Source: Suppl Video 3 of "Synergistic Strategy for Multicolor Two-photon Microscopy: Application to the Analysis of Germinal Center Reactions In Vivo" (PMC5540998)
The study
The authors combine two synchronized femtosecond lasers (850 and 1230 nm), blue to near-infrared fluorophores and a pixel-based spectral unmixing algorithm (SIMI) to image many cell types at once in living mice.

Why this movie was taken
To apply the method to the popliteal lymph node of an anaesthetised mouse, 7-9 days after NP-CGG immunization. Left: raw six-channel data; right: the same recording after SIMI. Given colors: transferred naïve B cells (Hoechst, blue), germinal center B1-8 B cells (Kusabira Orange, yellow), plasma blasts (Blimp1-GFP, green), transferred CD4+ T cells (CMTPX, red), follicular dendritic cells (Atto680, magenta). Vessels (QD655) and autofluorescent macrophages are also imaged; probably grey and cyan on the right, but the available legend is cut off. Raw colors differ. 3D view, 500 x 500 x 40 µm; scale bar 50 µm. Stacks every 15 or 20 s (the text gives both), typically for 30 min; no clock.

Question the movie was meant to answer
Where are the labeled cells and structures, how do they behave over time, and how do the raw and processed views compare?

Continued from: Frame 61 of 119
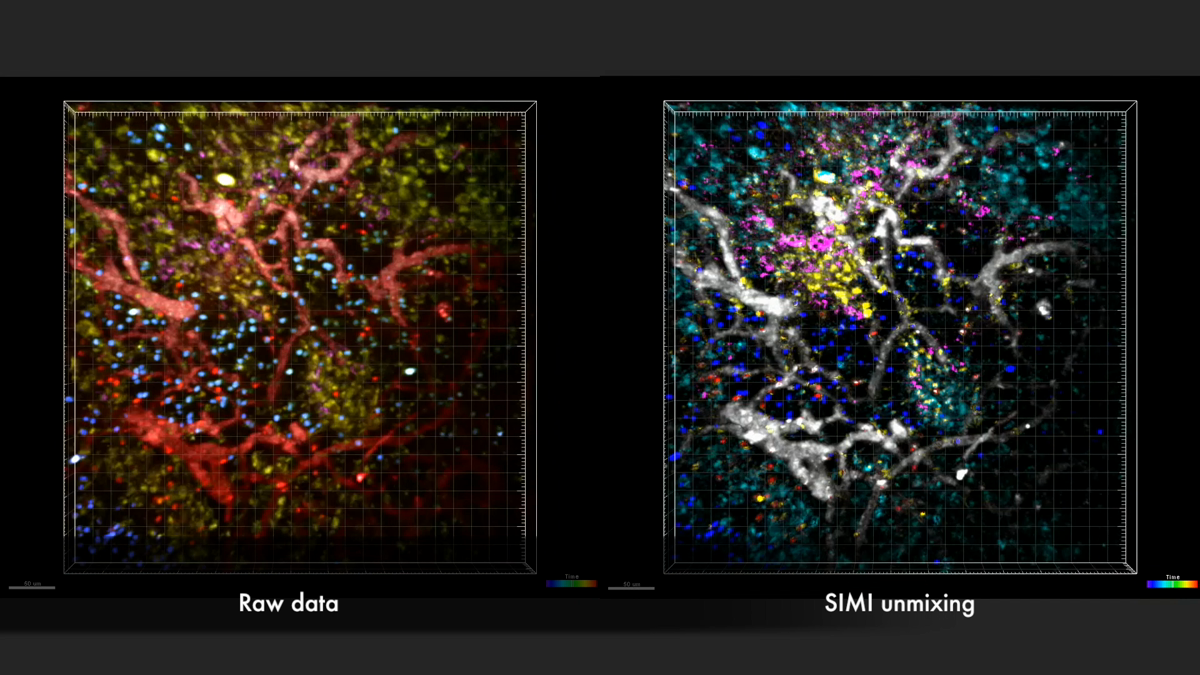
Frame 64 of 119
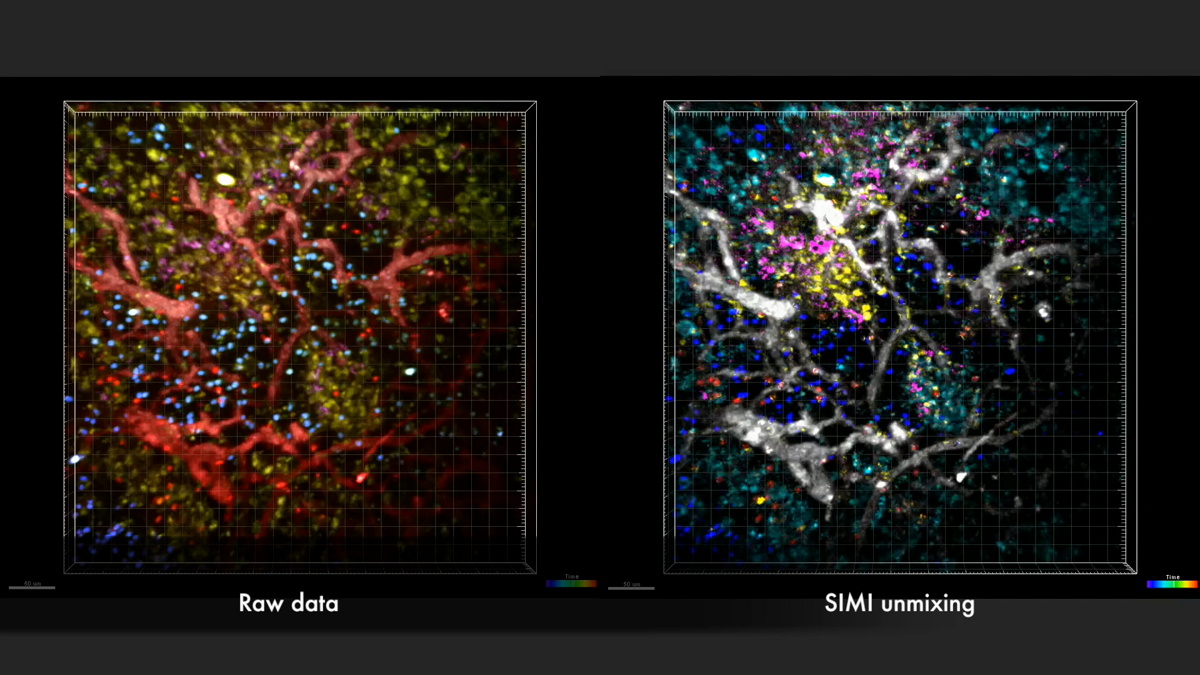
The germinal center keeps its organisation across one new stack, 15-20 s, while the whole tissue slides about 2.5 µm sideways as a unit. That slide is direct evidence that the tissue moves under the objective. B1-8 cells remain packed beside the main FDC clump, and the large B1-8 signal at the cluster edge, clearly two-lobed here, has not moved relative to its surroundings. It could be two touching cells, though a dividing blast or debris in a macrophage is not excluded.

The persistent FDC clump surrounds round gaps of about lymphocyte size. FDC networks enmesh B cells in other work, so these gaps may hold the mouse's own unlabelled B cells, although thresholding could also produce them. The raw view shows a probable Hoechst-labelled cell beside the gaps that unmixing hides, so at least one transferred naïve B cell probably overlaps this clump.

The branch running from the dense vessel along the cluster edge becomes bright and continuous, hiding B1-8 signal that lay over its path, and the matching raw stack shows a smaller rise. A depth shift fits, given the visible slide. After removing that slide, naïve B cells have moved about 1 µm or less.

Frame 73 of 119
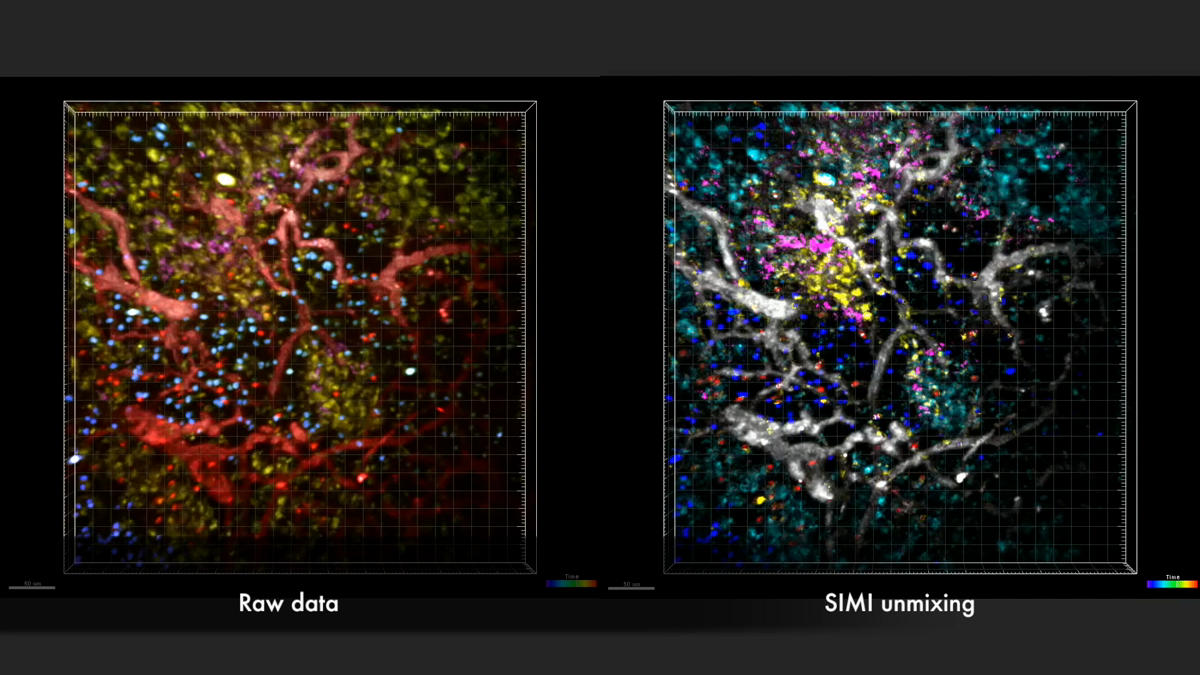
A T cell appears inside the B1-8 cluster. Three new stacks pass, 45-60 s, and in the last of them the raw view, which runs one stack ahead, shows a bright CMTPX cell among the packed B1-8 cells, faint one stack before. The unmixed view shows no clear T cell there, so strong Kusabira Orange signal may mask T cells in the germinal center. It probably rose from another depth or brightened, because no path leads to it.

Outside, naïve B cells move a median of about 1 µm and stay between the vessel branches, while two T cells cover about 8 µm each. The two-lobed B1-8 signal at the cluster edge resolves into two bodies, each about 7-8 µm across and 10 µm apart, without travelling, which favours two touching cells over one giant blast. The FDC clump keeps its place while its rounded gaps become indistinct, too ambiguous to read as lymphocytes leaving.

The dense vessel and its cluster-edge branch thin, exposing more B1-8 signal, as fine vessels among the naïve B cells become clearer. Such opposite changes fit a depth shift better than a general loss of flow. Small bright spots appear in these fine vessels in one stack and then vanish, possibly labelled objects passing in blood.

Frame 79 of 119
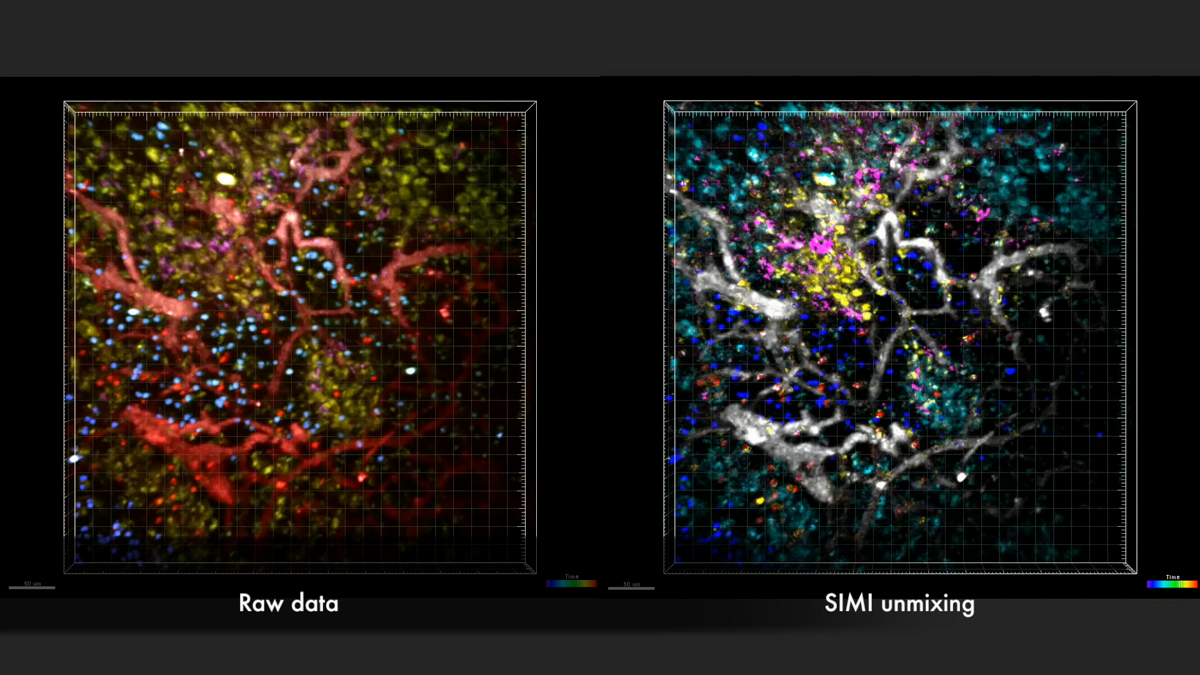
The follicle's fine vessels come into view as a connected loop, while the germinal center itself stays in place. Two new stacks pass, 30-40 s. A short cross-branch among the naïve B cells, barely traceable before, shows faintly after the first stack and joins its neighbours after the second, as the curved branch above it brightens. Both views show the link, so unmixing did not create it, and a vessel cannot grow this fast. Plasma refilling a poorly perfused capillary is possible, but the dense vessel beside the FDCs fades at the same time, so I still favour a depth shift bringing an existing connection into the imaged volume.

B1-8 cells remain packed beside the main FDC clump, which turns lobed and smaller around its fixed center. That reversible change again fits a stable network with fluctuating detection. In the raw view, the T cell inside the B1-8 cluster stays where it appeared, against a bright B1-8 cell in projection. Among the naïve B cells, one T cell crawls about 9 µm while most naïve cells shift about 1 µm.

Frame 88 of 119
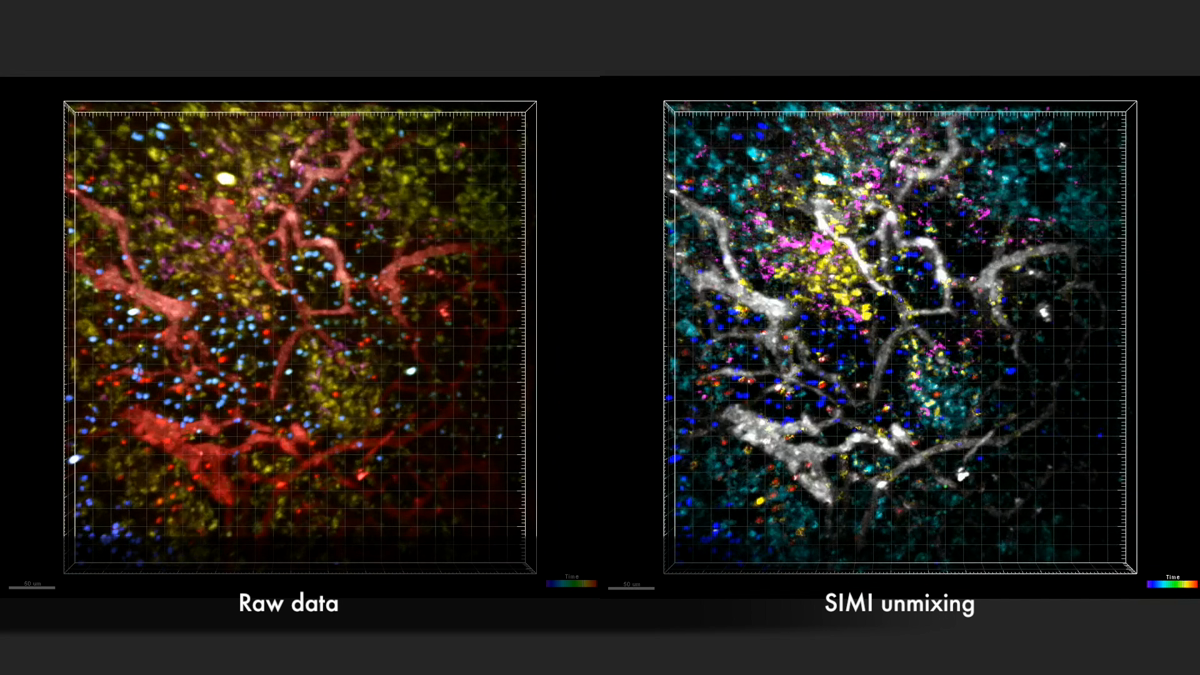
T cells show two behaviours at once: roaming outside the germinal center and holding still inside it. Three new stacks pass, 45-60 s. Three T cells outside the cluster each crawl 10-12 µm, while the T cell seen among the B1-8 cells in the raw view does not move measurably. A halt beside B1-8 cells would suit a cognate contact, but projection and a few stacks cannot establish touching or help. Naïve B cells move about 1 µm and keep to the spaces between branches. B1-8 cells remain packed around the FDC clump, which keeps its center.

The dense vessel beside the FDCs brightens first, then its cluster-edge branch becomes a continuous bright line in both views. Meanwhile the arch of the curved vessel dims, and the cross-branch among the naïve B cells fades before recovering in the last stack, so both it and the cluster-edge branch end up bright. I treated these vessels as trading places through a depth shift; their joint brightness means one uniform shift is not enough. Uneven tissue motion could explain it, and so could changing plasma label or flow between capillaries. Small B1-8 specks over the large vessel come and go, so they do not show a cell entering the blood.

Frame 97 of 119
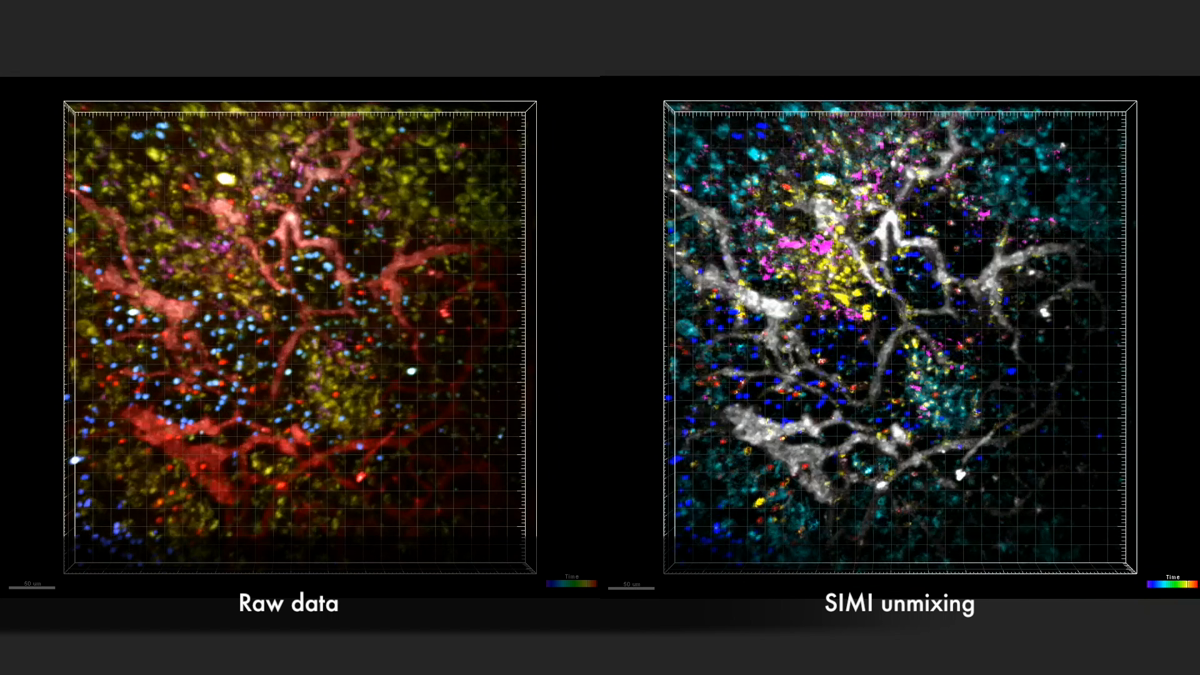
The germinal center keeps its arrangement while single lymphocytes move around it over three new stacks, 45-60 s. One naïve B cell is an exception to its slow neighbours: over the last 4-5 minutes it has crept about 24 µm toward the cluster, to just outside the rim. It has not entered. The other naïve B cells move a median of about 1 µm, several T cells about 8-9 µm, and in the raw view the T cell inside the cluster still holds its place, with a second, fainter one appearing among the B1-8 cells in the last stack.

The vessels change in sequence. The branch along the cluster edge thins first, when the curved vessel and cross-branch are still bright. Those then dim along the arm farther from the cluster, and finally the curved vessel's near bend brightens as the edge branch recovers only as a narrow line. Both views show the main changes. Quantum dots would normally stay in a capillary whose flow merely stopped, so fading by itself is weak evidence for halted perfusion. Uneven tissue movement through the imaged depth fits this staggered pattern better, though red-cell packing or vessel narrowing remains possible.

FDC signal at the opposite end shrinks and partly recovers, so it is still no guide to zoning.

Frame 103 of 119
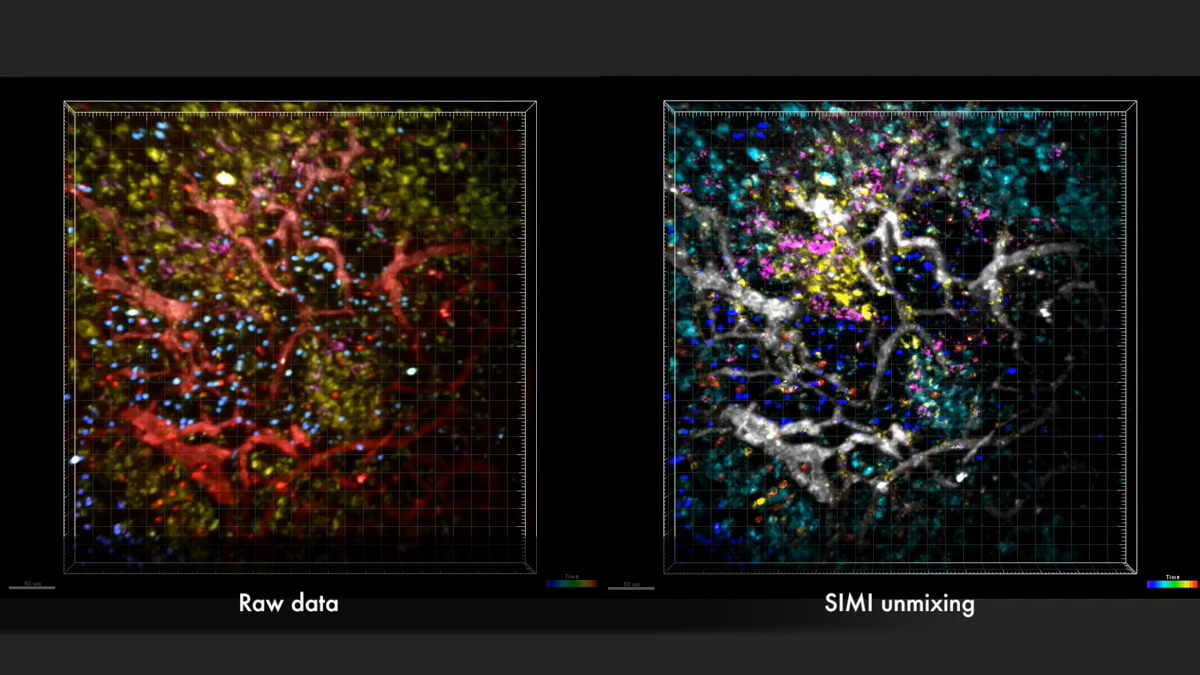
A T cell leaves the edge of the germinal center while one inside it stays. Two new stacks pass, 30-40 s. A T cell that had lingered beside naïve B cells just outside the cluster, probably the one that earlier skirted the rim, moves about 11 µm away from the B1-8 cells. In the raw view, the T cell among the B1-8 cells holds its place and the second, fainter one advances slightly toward the FDC clump. Other naïve B cells move about 1 µm.

Neighbouring vessel segments change independently. The dense vessel beside the FDCs brightens in the first stack and fills further in the second, in both views. Its cluster-edge branch keeps a narrow line at first, then fades, and the cross-branch also weakens, while the arch of the curved vessel stays bright. These segments do not share one simple rise and fall in plasma label. Uneven tissue movement through the depth limits still fits best, although local flow changes remain possible.

B1-8 cells stay packed as the edge branch fades over them. The FDC signal breaks into several smaller pieces around its persistent center, too quickly for network remodelling.

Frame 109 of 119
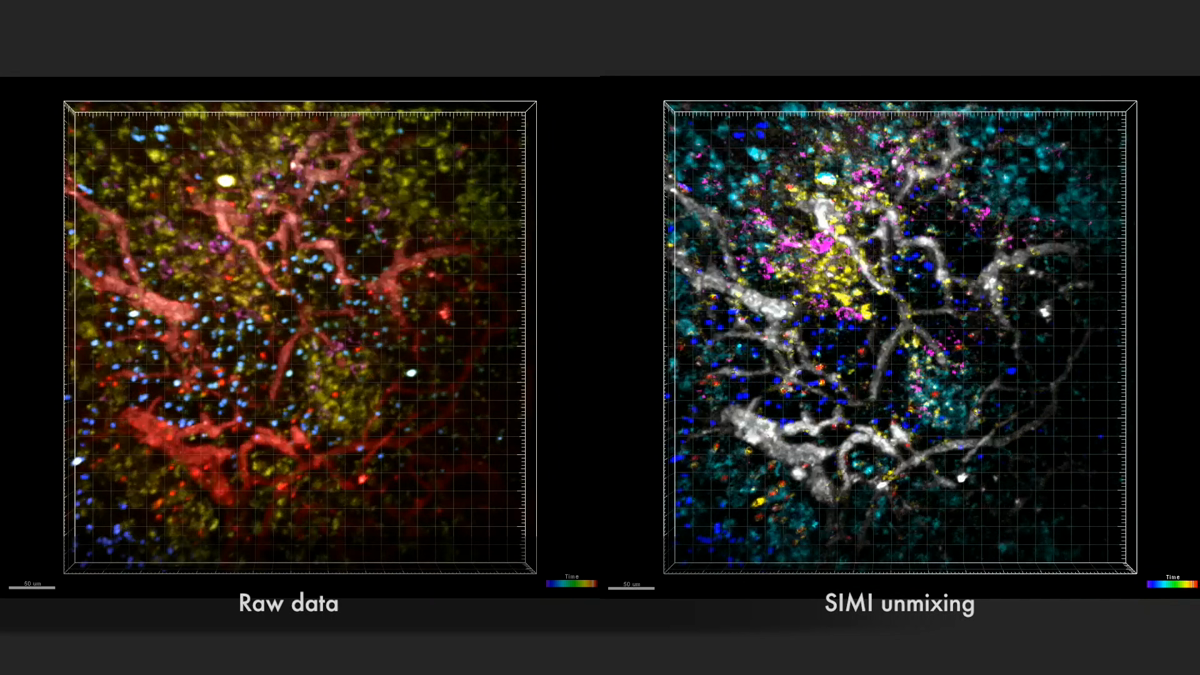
The second T cell inside the germinal center is crawling toward the FDC clump. In the raw view it has moved about 10 µm through the B1-8 cells since it appeared four stacks ago, 60-80 s, while the first T cell stays against a bright B1-8 cell. Two of those stacks fall in this interval. Outside the cluster, T cells move up to 9 µm and naïve B cells about 1 µm.

The capillaries at the edge also show how they connect. In the first stack, the cluster-edge branch returns as a continuous line from the dense vessel, while the arch of the curved vessel loses its continuity. In the second, the dense vessel thins, the arch dims further, and the edge branch can be traced to a junction with the cross-branch and a vessel running among the naïve B cells. Both views show the junction, so these segments probably belong to one capillary network crossing the imaged depth unevenly. A bright spot sits in that vessel for one stack in both views and then is gone, compatible with a labelled object carried in blood.

B1-8 cells stay packed as the FDC signal contracts into a compact clump around a small gap, again without moving its center. The raw view shows a Hoechst-labelled cell over this clump.

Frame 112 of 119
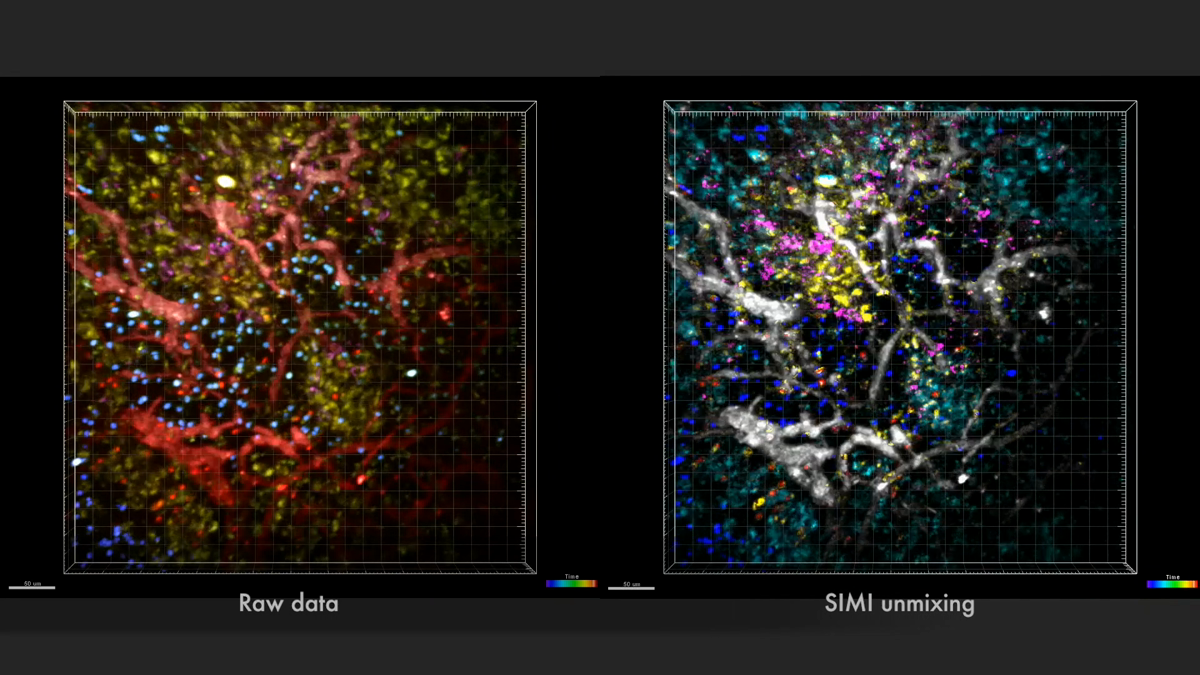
The germinal center keeps its layout while a T cell approaches the FDC clump from within it. Only the last step brings a new stack, 15-20 s. In the raw view, the T cell moving through the B1-8 cells stretches out and advances about 4 µm toward the clump; the other intracluster T cell stays close to its place. B1-8 cells stay packed beside the main FDC clump, and naïve B cells move about 1 µm after allowing for a slide of the whole field of nearly 2 µm.

In that single stack, the capillary junction becomes harder to trace: the cross-branch and the short link toward the cluster edge fade, while the edge branch itself stays bright and other branches outside the cluster fill in. A junction cannot dismantle and vessels cannot grow this fast, so connected segments probably moved unevenly through the imaged depth, as the sideways slide supports, though local flow changes remain possible.

The gap inside the FDC clump closes in the unmixed view. The Hoechst-labelled cell over the clump is still there in the raw view, so the closure does not show that lymphocyte leaving.

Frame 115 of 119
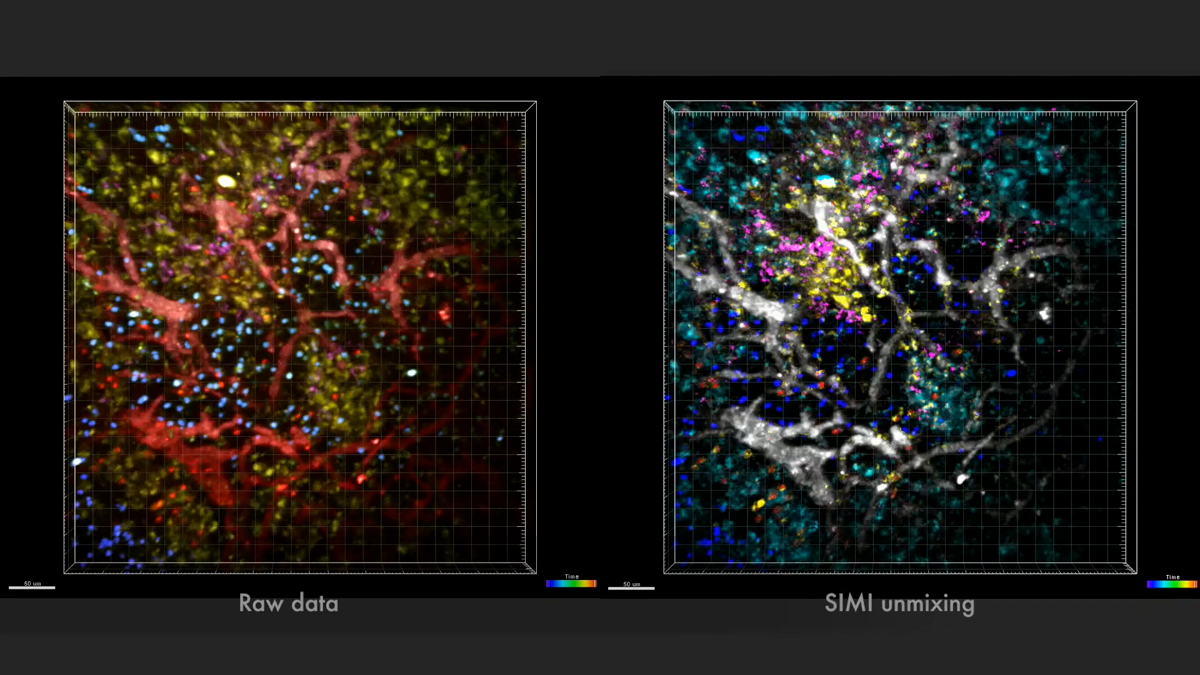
The T cell inside the germinal center reaches the edge of the FDC clump in the raw view, after another step of about 8 µm in a single stack, 15-20 s. Its path since it appeared is about 22 µm in 90-120 s, or 11-15 µm/min, ordinary speed for a lymph node T cell. Light-zone T cells do patrol among FDCs and B cells in other work, but contact cannot be confirmed in projection. B1-8 cells stay packed, and the large two-lobed B1-8 signal at the cluster edge keeps its place over the whole recording so far, which argues for arrested or touching cells, or a contained object, over a crawling cell. Naïve B cells move about 1 µm.

The cross-branch remains faint after unmixing; it is clear only in the raw view, which already shows the next stack. A descending branch on the far side of the naïve B cells becomes longer, and the cluster-edge branch persists. This supports a stable capillary network sampled unevenly in depth, though a brief flow change remains possible.

The gap in the FDC clump reopens, so its earlier closure cannot be read as a lymphocyte leaving for good.

